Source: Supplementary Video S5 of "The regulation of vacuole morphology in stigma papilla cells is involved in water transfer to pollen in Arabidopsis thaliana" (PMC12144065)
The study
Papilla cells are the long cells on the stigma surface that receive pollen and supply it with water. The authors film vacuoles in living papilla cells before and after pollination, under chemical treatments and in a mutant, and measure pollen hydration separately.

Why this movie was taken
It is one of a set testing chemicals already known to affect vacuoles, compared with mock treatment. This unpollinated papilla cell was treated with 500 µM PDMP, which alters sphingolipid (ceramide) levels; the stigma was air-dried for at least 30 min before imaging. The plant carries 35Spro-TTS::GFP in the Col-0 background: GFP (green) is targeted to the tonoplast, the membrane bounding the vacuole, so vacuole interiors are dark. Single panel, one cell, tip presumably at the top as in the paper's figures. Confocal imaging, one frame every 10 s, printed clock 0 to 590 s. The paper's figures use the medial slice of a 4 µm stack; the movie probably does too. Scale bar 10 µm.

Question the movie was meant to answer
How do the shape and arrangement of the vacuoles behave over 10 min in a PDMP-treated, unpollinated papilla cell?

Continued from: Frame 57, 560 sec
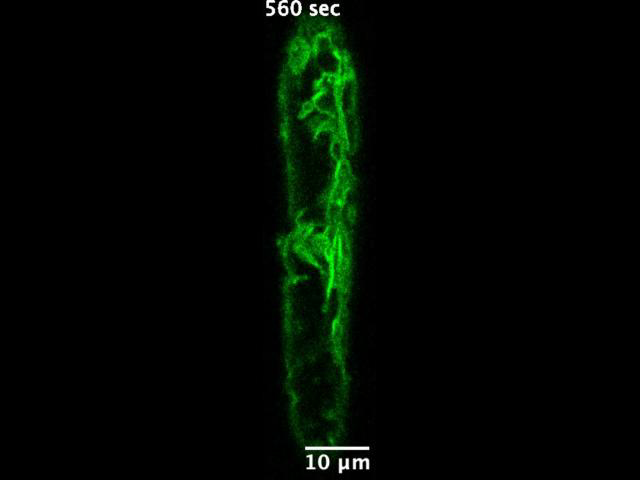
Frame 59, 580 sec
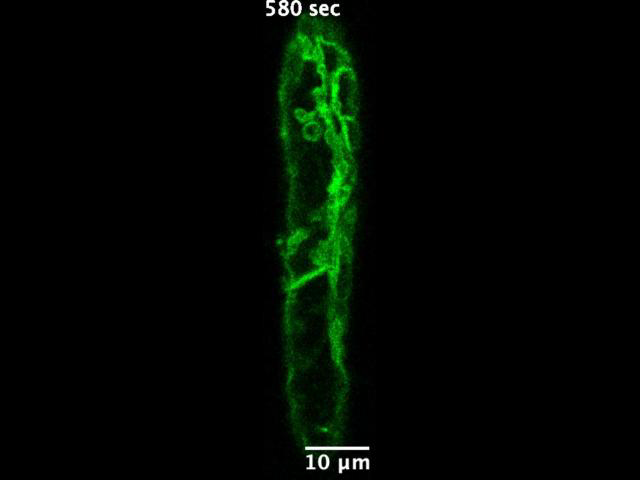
The cell turns its mid-cell folds into a taut bridge while its tip is re-partitioned. By 570 s the fan opens into two arms around a dark space about 5 µm long. By 580 s the lower arm is a straight, bright strand about 7 µm long, meeting the flank where the short spur stood, and the upper arm is reduced to a patch there. The spur probably became part of this anchor; tension from actomyosin could straighten the fold, though a sheet turning edge-on would look similar.

The axial strand is again traceable to the lower flank segment, so the withdrawal I described was probably partly a shift out of plane.

Subapically, branches give way to clustered rings; one stays in place and measures about 2.2 µm across at 570 s and 2.4 µm at 580 s, a difference too small to call swelling, while its lumen looks clearer, as a more central section would. At the tip, the rounded lumen gives way to longitudinal membranes separating several dark spaces. No fusion is resolved.

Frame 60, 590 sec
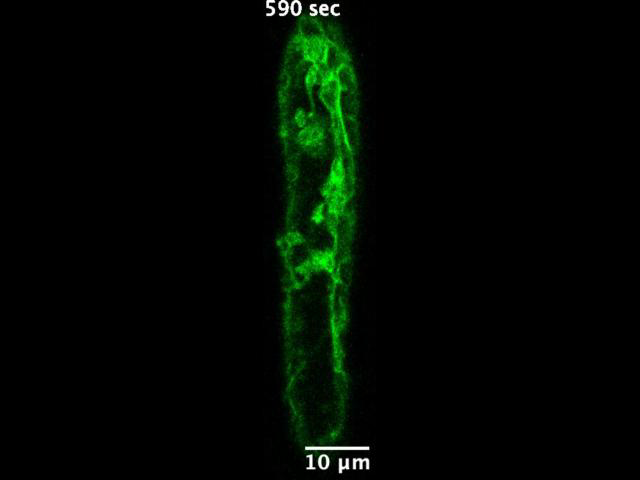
The cell releases its taut mid-cell bridge into a lobed fold while membrane under apparent tension appears nearer the tip. The bridge keeps its junction with the axial strand but thickens and ends in loops at the flank, so the anchor I described was brief. Subapically, the axial strand opens into a teardrop-shaped compartment about 5 µm long, tapering into paired membranes, and a thread of similar length hangs from a lobe beside it, probably a tubule or narrow strand pulled by actomyosin. The ring gives way to a broader, filled patch at nearly the same place, as expected from sectioning a vacuole's cap.

A rounded border again closes the basal dark space, favouring a large lumen. Over 10 min, the packed small rings gave way in this slice to broad spaces, most open at about 300–400 s, and then to sheets, folds and strands that refilled part of the upper half; remodelling is still active. Fusion was never resolved. The mock cell also shows large spaces, sheets and strands, so this late state looks ordinary; only the packed rings of the first minutes set the PDMP-treated cell apart, and one cell each cannot prove the cause.

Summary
In this unpollinated, PDMP-treated papilla cell, the tonoplast bounds compartments that are continually moved and reshaped, probably by actomyosin acting through cytoplasmic strands. At 0 s, TTS::GFP outlined many rings about 1–2 µm across, clustered at the tip, subapically and toward the base. Until about 140 s the clusters mixed and dispersed while most rings stayed small. From 140 to 290 s, groups ran from the base toward the tip at roughly 0.2–0.6 µm/s, and smooth borders outlined broad dark spaces, probably large lumens; some rings and rods lay within these outlines, so they may be bulbs or folds of tonoplast rather than separate vacuoles. From 300 to 410 s, when the slice was most open, the mid-cell mass opened into linked threads, moved tipward and fell back, while a basal strand extended tipward, first at 0.2 µm/s, then at 0.8 µm/s and perhaps 1.1 µm/s. By 440 s an axial strand ran along much of the cell. From 450 to 590 s this strand forked, lost and regained visible connections, while sheets, lobes and bridges formed and disappeared within 10–20 s and folded membrane refilled much of the upper half.

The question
The movie answers partly. The vacuoles were highly unstable in shape and arrangement: packed small rings (0 s) gave way to strands, files and a broad bordered space (240 s), then an axial partition (440 s), sheets and lobes (500 s), and finally large spaces with bridges, loops and clusters (590 s). Remodelling never stopped. The mock-treated cell in the same series changed about as much between frames, so PDMP did not immobilise this cell's vacuolar system. The mock cell differed mainly at the start: it showed strands, sheets and bordered spaces, with about 10 ring-like profiles per frame in the first minute and almost none from 120 to 240 s, against roughly 20–35 here during the first 4 min. The untreated, E-64d-treated and 1 µM wortmannin-treated cells also lacked packed rings on this scale. After 5 min the PDMP-treated cell came closer to the mock in kind, though its spaces stayed smaller than the mock's widest. One cell per treatment, without a pre-treatment frame, cannot show that PDMP caused the subdivision. The slice also cannot show whether small vacuoles fused, connected out of plane or left it.

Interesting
1. The shift from many rings to large spaces could reflect fusion, recovery from drying or handling, a response to imaging, or exchange with other planes. Marker signal in the slice fell by about a quarter by 350 s, then rose to nearly a fifth above its starting level by 500 s. New synthesis is unlikely that fast, so membrane probably moved in and out of the slice or the focus changed. I am confident of the shift in this slice, not its cause. Fast 3D imaging with a lumenal dye, photobleaching of connected lumens, and mock and low-light controls in many cells would separate these.

2. Membrane loops advanced tipward while their basal ends stayed put (380–410 s), suggesting anchored tonoplast pulled along tracks. I am moderately confident of the extension, less of the loop's identity and the motor. Dual imaging with an actin marker, plus latrunculin B or myosin mutants, would test this.

3. The flank margin changed from smooth and diffuse (0 s) to sharper and wavy (440–500 s), and the visible outline of the upper half narrowed by roughly a tenth, although fading margin signal or a focus shift could account for that. Large-vacuole tonoplast may have come to line the cortex, or the protoplast may have lost volume; my confidence is low. A plasma-membrane marker and 3D volume measurements would distinguish these.

